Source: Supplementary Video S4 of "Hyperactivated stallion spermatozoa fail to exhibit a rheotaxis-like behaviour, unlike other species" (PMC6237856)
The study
The authors examine how stallion sperm swim in still fluid and in a microfluidic channel with fluid flow, with and without drug-induced hyperactivation (a change in tail beating linked to capacitation), and compare them with human and ram sperm.

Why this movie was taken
It is a control, recorded so that the movement of non-hyperactivated and hyperactivated sperm can be compared. It shows fresh (not frozen-thawed) stallion sperm in a static environment, with no imposed flow. Fresh semen was diluted in INRA96 and stored at 4 °C; control sperm were incubated 15 min in TALP medium (about 0.9 cP, pH 7.4) without procaine, the drug used to induce hyperactivation. Single panel, no fluorescent marker; the look is that of phase contrast, which the paper used for static samples on a 37 °C stage. The exact chamber for this clip is not stated. No clock or scale bar is visible in the frames seen; frame interval and scale are not given.

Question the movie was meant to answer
How do the heads and tails of untreated fresh stallion sperm move in still fluid, and what paths do the cells take?

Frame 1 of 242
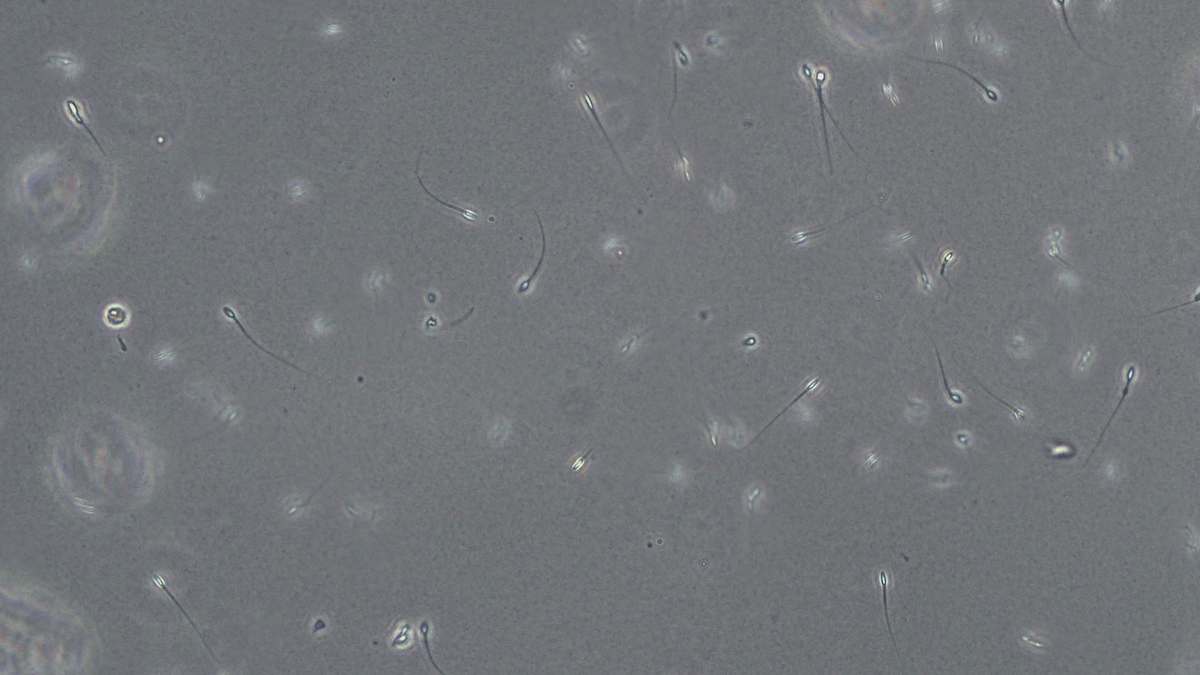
These are fresh stallion sperm, each a single-cell swimmer with a flattened, paddle-shaped head carrying condensed DNA, a midpiece wrapped in mitochondria, and a long flagellum. From other work, dynein motors slide the microtubule doublets of the axoneme past one another, using ATP from mitochondria (especially important in stallion sperm) and glycolysis, and the sliding becomes bending waves that travel toward the tail tip. At this scale viscosity overwhelms inertia, so a cell advances only while its tail beats, and the beat's symmetry and any rolling shape its path. Hyperactivation, typically driven by calcium entry, makes the beat deeper and more lopsided; these procaine-free controls show the baseline.

The sperm point in all directions, as expected without flow to orient them. In-focus tails are mostly straight or held in one shallow arc, without the sharp, whip-like bends of hyperactivation, though a single instant cannot separate a low-amplitude beat from an idle tail. Some heads appear as broad ovals and others as narrow bright slivers, so cells lie flat or edge-on, probably at different phases of rolling if they are swimming. Many more are blurred, so the population occupies several depths. Two sperm lie with heads side by side, perhaps attached or merely crossing. Which cells are motile remains open.

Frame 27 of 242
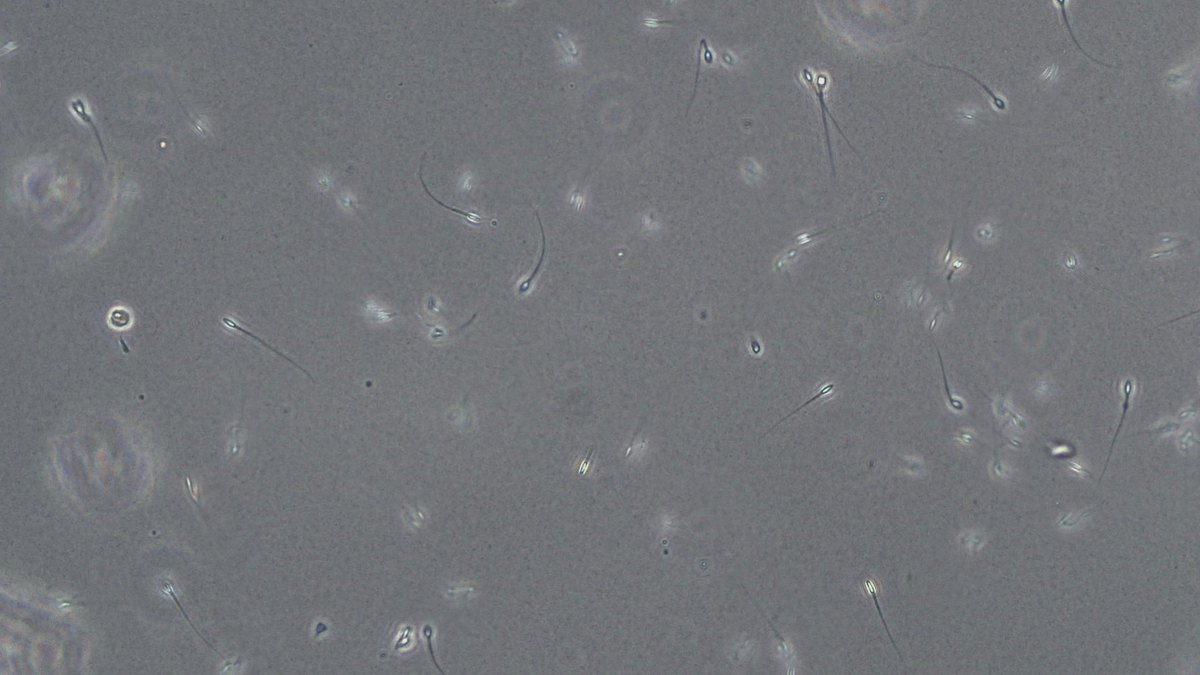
The population splits into fast swimmers and cells that go almost nowhere. Most of the sharply focused sperm hold position, and several keep the same tail arc throughout, so their axonemes are probably idle and the curve is a resting shape rather than one phase of a shallow beat. The side-by-side pair also stays together, which favours attachment over a chance crossing. Sperm are denser than medium, so these cells have probably settled on or stuck to a surface; dead and merely quiescent cells look alike here.

A few stationary cells are not inert: one right of centre turns its head from edge-on to flat while its tail bends and straightens, either from weak beating or from being jostled as others pass.

The blurred sperm at other depths are the active swimmers, and many circle. One near the centre loops about every 19 frames on a circle roughly three head lengths across, and others loop in either sense. A circle narrower than the tail is long implies thrust biased to one side; in mouse and bull sperm, cells that do not roll circle in this way (PMC4354980, PMC8387022). A few others run more than ten head lengths nearly straight, heads swinging side to side.

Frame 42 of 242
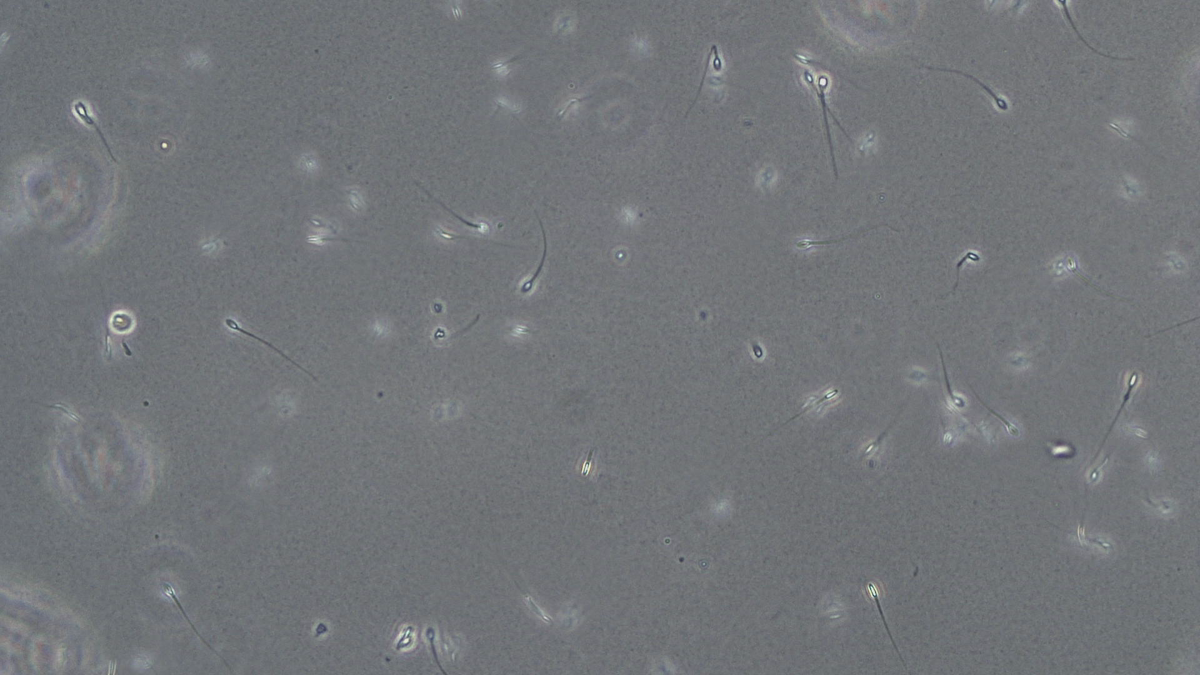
Settled sperm are being reshaped by their neighbours. Near the centre, a swimmer crosses the tail of the deeply arched sperm and that tail straightens over the next few frames, while its head stays put; a second swimmer then passes its head. Its arched neighbour keeps the same shape. The timing makes a passive push the best explanation, and no repeated bending follows that would show an active beat.

The same happens at right, where a settled sperm barely moves until a swimmer passes along its tail, then shifts and tilts slightly, as a loosely held, passive body would.

The cell noted right of centre now holds a sharp bend behind its head, after a cluster of swimmers passed it. That bend persists over many frames, so a bent midpiece or stalled flagellum fits better than a whip-like hyperactivated stroke; sharp bends do occur without procaine.

Swimmers keep crossing in many directions. Several still loop within small circles while others run nearly straight, so one-sided and averaged-out thrust coexist in this untreated sample. Several gather around settled cells at lower right before the cluster thins, with no clear attachment.

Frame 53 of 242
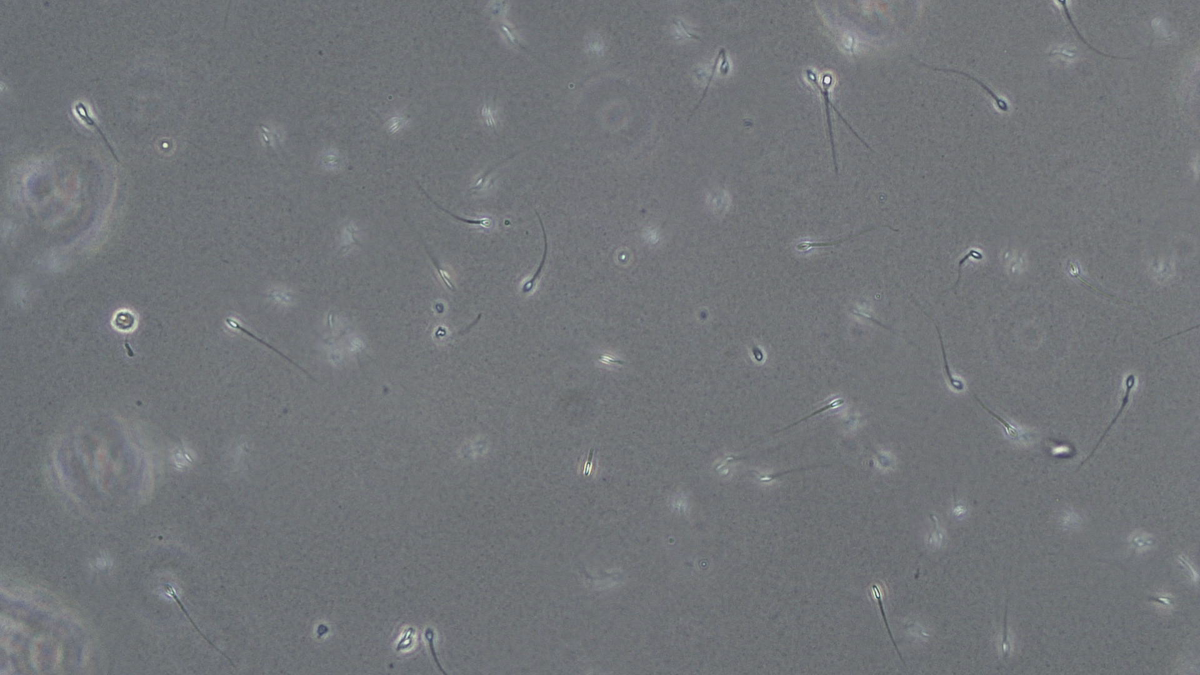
Two ways of swimming run side by side. At lower right, one cell advances about five head lengths, head first with its tail trailing, on a nearly straight diagonal path, its head swaying by about a quarter of a head length and alternating between a broader and a slimmer profile. That fits side-to-side yaw or rolling as the flagellum beats. Elsewhere, several more blurred sperm turn through much of a full circle in the same 11 frames without leaving their spot, so their thrust is biased to one side and not averaged out, probably because they roll little.

The swimmers that had gathered by the settled cells at lower right have dispersed, leaving those cells in place with only a slight shift. That points to a passing encounter rather than adhesion; collisions or flow from beating tails probably nudged the settled cells.

The sharply bent sperm keeps its bend, further weakening the idea of an active stroke. The central sperm whose tail was pushed straighter holds a shallow curve with no rhythmic bending. The attached pair also persists, with heads together and tails diverging.

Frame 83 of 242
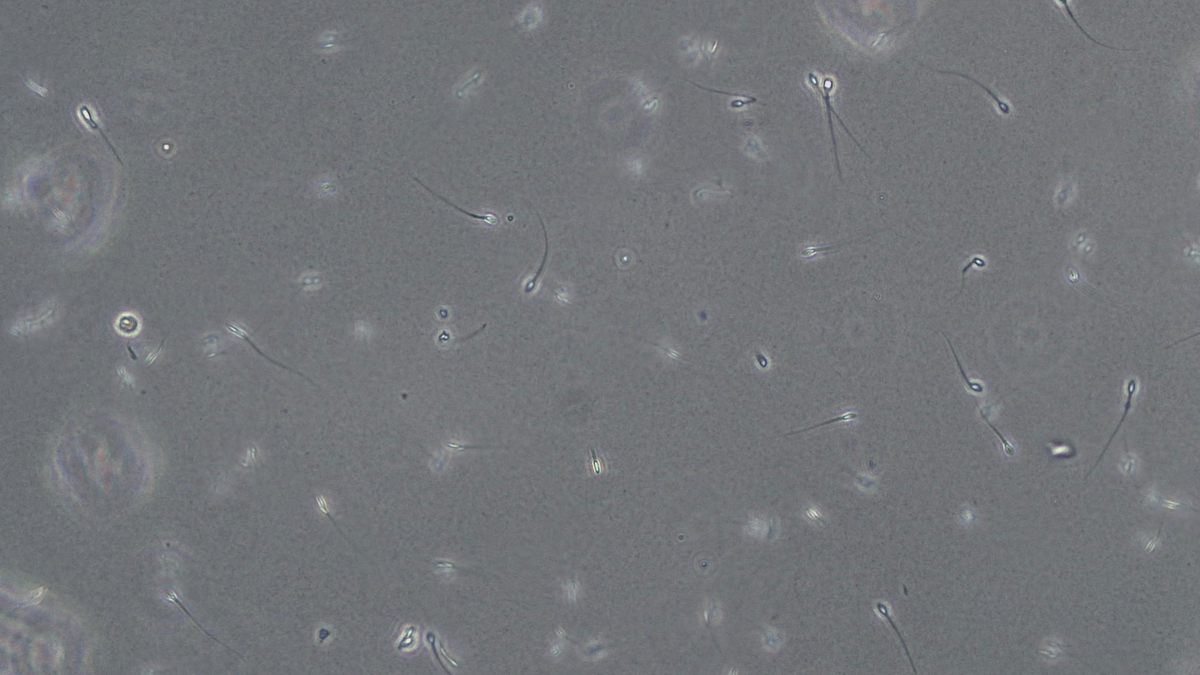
Progressive and circling sperm can now be separated clearly. One cell near the centre runs about 16 head lengths toward lower right on a nearly straight path. At left, another covers about nine head lengths in 14 frames on a gently curved path that takes it across the settled sperm. Meanwhile a blurred cell left of centre completes more than one and a half turns, and others loop nearby. Thrust that averages out, probably by rolling, would give the straight runs, while an uneven beat without full rolling would give the circles.

The settled sperm at left goes from a nearly straight to a curved tail early in this interval, its head widening to an oval, with no swimmer touching it. It then holds that shape for about 20 frames until the swimmer crosses. A single slow change followed by a long hold argues against beating; a curved, stiff tail turning over, or flow from neighbours, is more likely.

At lower right, another settled sperm shifts tail-first after a swimmer meets its head, which fits a passive push. The attached pair and the sharply bent sperm persist.

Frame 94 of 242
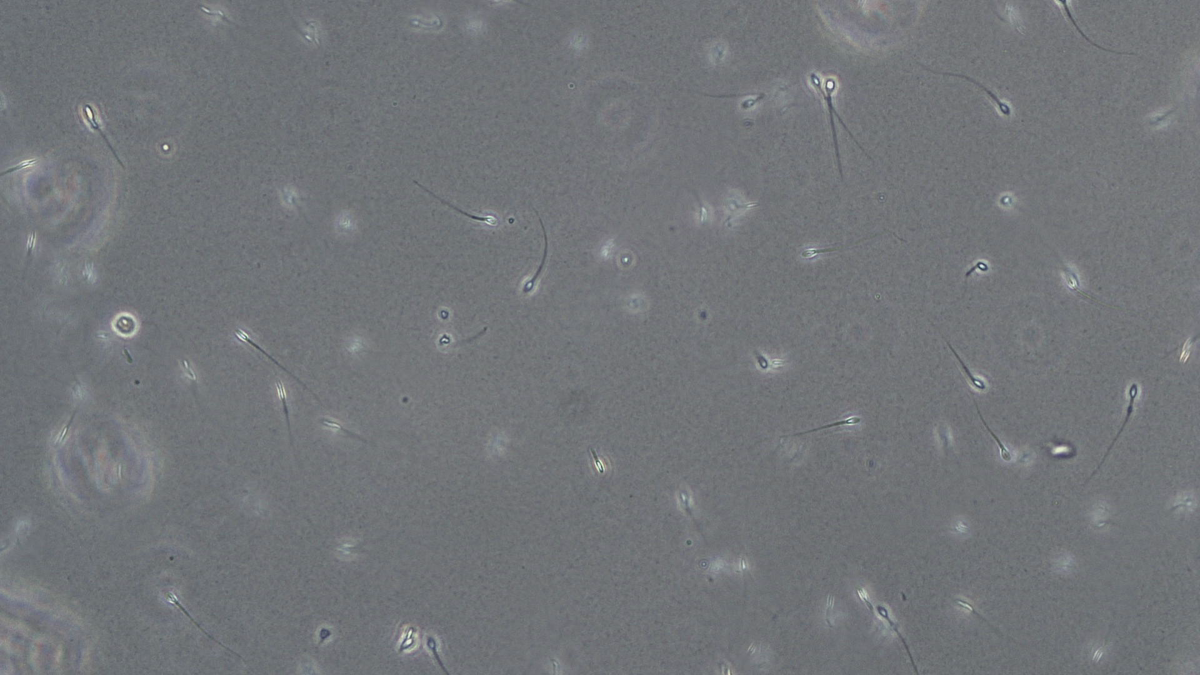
Several progressive swimmers can be followed at once, although they remain only part of the motile population. Below the settled sperm at left, one cell swims about five head lengths toward it. A second keeps a nearly parallel course, and a third heads away to the left. Another, farther right, continues a nearly straight run of about six head lengths. At the same time, blurred sperm left of centre keep looping in place, some turning one way and some the other.

The first cell's path wobbles slightly, its head alternates between a sharp paired sliver and a blurrier profile, and its tail swings from oblique to nearly in line with the path. That fits head yaw countering each tail stroke, probably with some rolling. In bull sperm, rolling lets even an unevenly beating cell progress (PMC8387022), so a straight path does not prove a symmetric beat. The head swings every few frames, too close to the frame spacing to give a reliable beat frequency.

The settled sperm's tail straightens and stays nearly straight after a neighbour leaves its head, so passive relaxation fits better than beating. The attached pair and the sharply bent sperm persist.

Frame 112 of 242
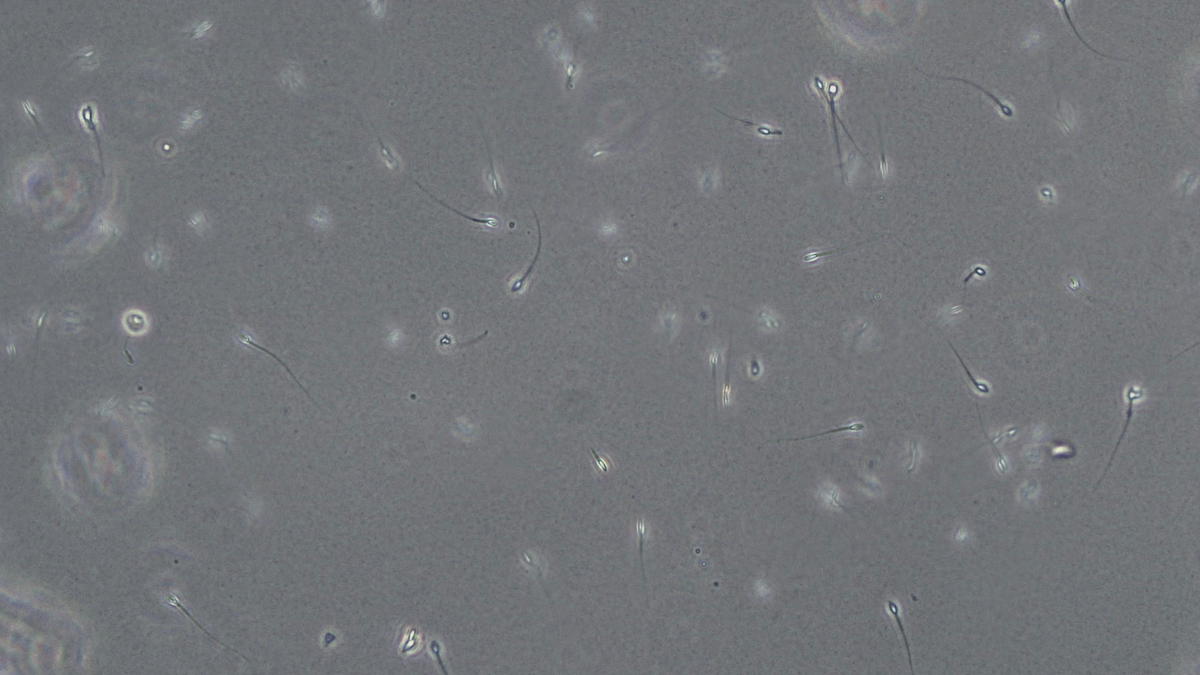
Some untreated sperm progress steadily while others circle. One progressive cell can be followed for the whole interval: it leaves the side of the short-looking settled sperm right of centre and covers about 12 head lengths, head leading and tail trailing, on a slightly wobbling, gently curved path. Its sideways thrust must largely average out over many beats. In the same time two blurred cells left of centre each complete more than a full turn on circles less than three head lengths across, in opposite senses, so their thrust stays one-sided. Two swimmers also pass closely in opposite directions without sticking, as expected with no flow to align them.

The settled cells mostly respond passively. The arched central sperm shifts sideways just after a swimmer crosses it, yet keeps its curve. At right, a settled sperm's head goes from oval to narrow as swimmers crowd it, probably because it was tilted. The left settled sperm's tail curves again after a swimmer reaches its head, so its straightening was not lasting; pushing is the simpler explanation. The attached pair and sharply bent cell persist.

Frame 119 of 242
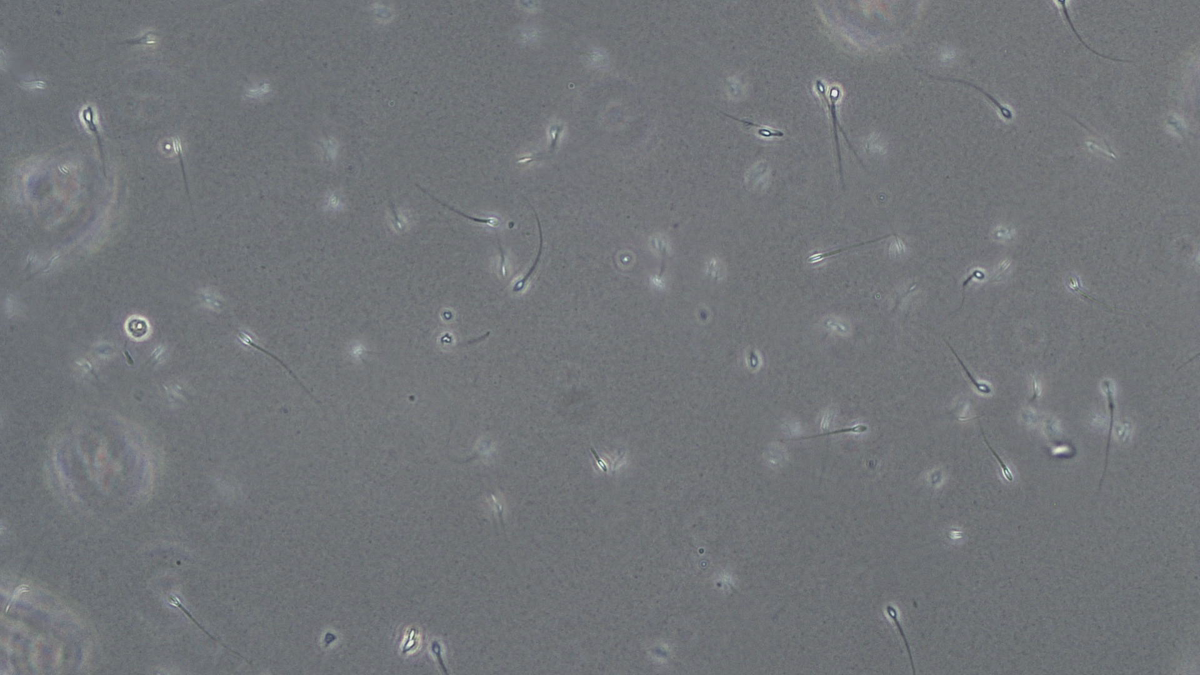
Progressive swimmers pass settled cells with little deflection, while circling cells stay in their own small areas. One swimmer runs head first from beside the attached pair to the tail tip of the straight-tailed sperm below, covering about five head lengths on a nearly straight path. Its head switches between a sliver and a blurrier, broader or paired profile, again fitting yaw or rolling. Another slips past the arched central sperm at a similar overall pace, and a third passes the sharply bent cell. Neither settled cell changes shape or shifts much, so these passes probably occur at slightly different depths. Several more blurred sperm turn through a third to nearly half a circle in these few frames, so one-sided thrust persists beside averaged thrust.

At the right, the crowded settled sperm slowly pivots: its head shifts more than one head length while the far tail hardly moves. Swimmers press around its head just before and during the turn, so pushing is likely. The settled sperm just inside it creeps head first by about half a head length as its tail straightens, which fits passive recovery or slow drift better than beating.

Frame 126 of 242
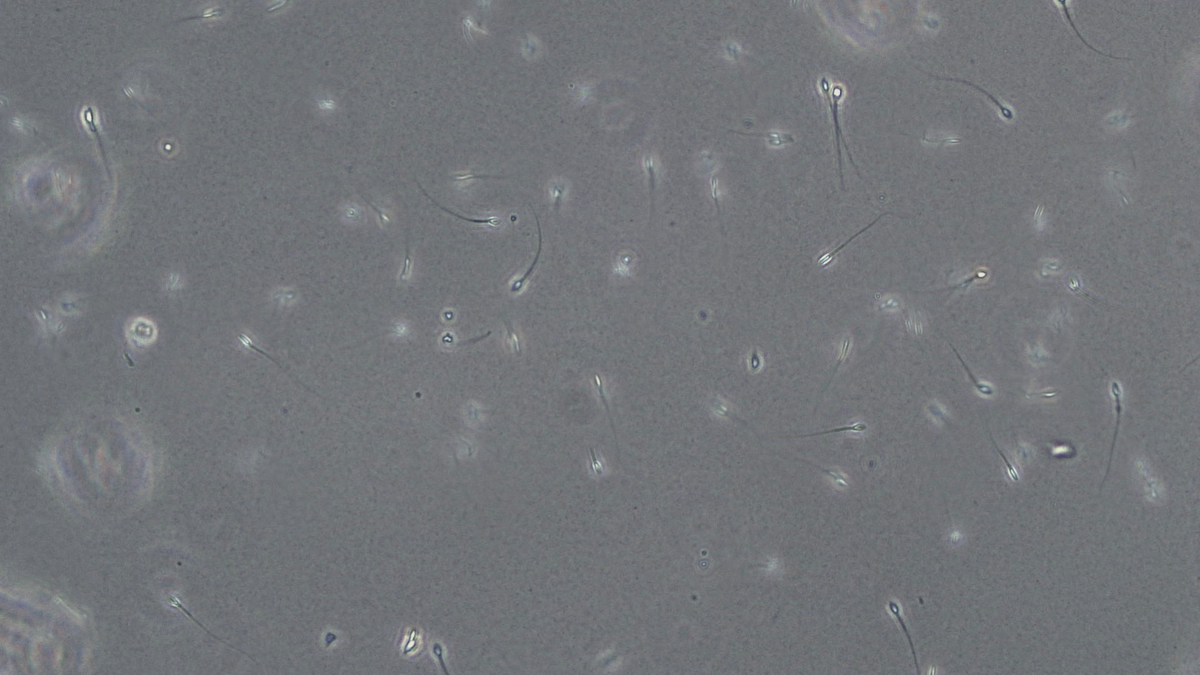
Straight swimmers head different ways at similar speed, as expected without flow, while the circling cells go on turning in place. One climbs from beside the settled sperm at lower right, covering about four head lengths on a nearly straight path with its tail trailing. Another leaves the tail tip of the straight-tailed sperm and travels about as far in nearly the opposite direction. The blurred circlers near the centre and left of centre turn by roughly a third of a circle meanwhile, moving along their paths at a pace not far below that of the straight swimmers, so they differ mainly in how evenly thrust is averaged rather than in whether they beat.

The straight-tailed sperm then swings abruptly through a modest angle, its tail staying fairly straight, so a loosely held body displaced by the departing swimmer is more likely than a strong stroke. The crowded sperm at the far right is less clear: its head shifts slightly after its neighbours begin moving away, which fits wake flow or slow drift.

The sharply bent sperm changes head profile, and a long tail now appears behind it. A blurred swimmer has reached that spot, so the tail may be the swimmer's; straightening of the bend remains uncertain.

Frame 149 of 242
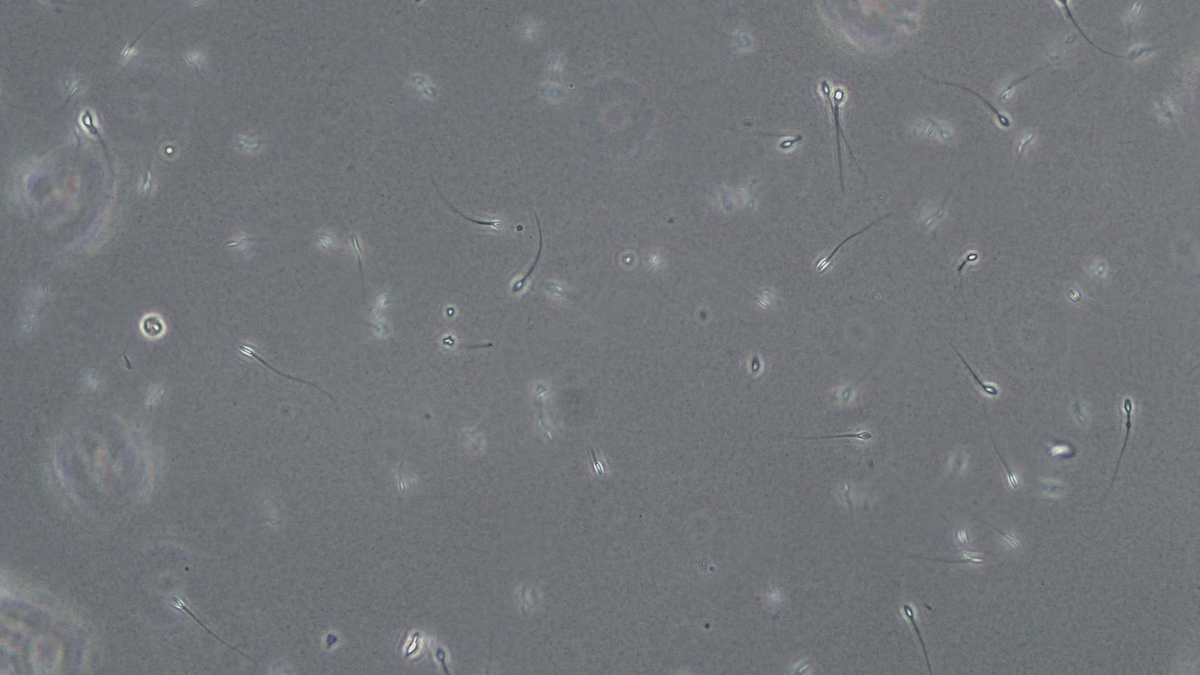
Circling dominates several of the motile sperm here. Four blurred cells, near the top, centre, left and lower right of centre, each turn by about one full circle or more over 23 frames, on loops about three head lengths across. Others run nearly straight for about ten head lengths. Blur stays nearly constant in the circlers, so they probably remain at one depth, perhaps guided by another surface.

The settled sperm at left changes its tail from an S shape to nearly straight and then to a gentle S again, with no swimmer touching it. Each change takes several frames or more, far slower than the head swing of the swimmers, so this is weak evidence for beating; a bent tail slowly turning over would look similar. The straight-tailed sperm also becomes sinuous, but as a swimmer passes along its tail, so passive bending is likely there and the curve only partly relaxes.

The crowded sperm at far right creeps tail-first by about one head length. Since sperm normally propel themselves head first, this movement is passive. The round, tailless body at left shifts similarly and the attached pair much less in a similar direction, so a slow shared drift with local pushing on top fits.

The sharply bent sperm keeps its bend; the long tail seen earlier probably belonged to the swimmer.

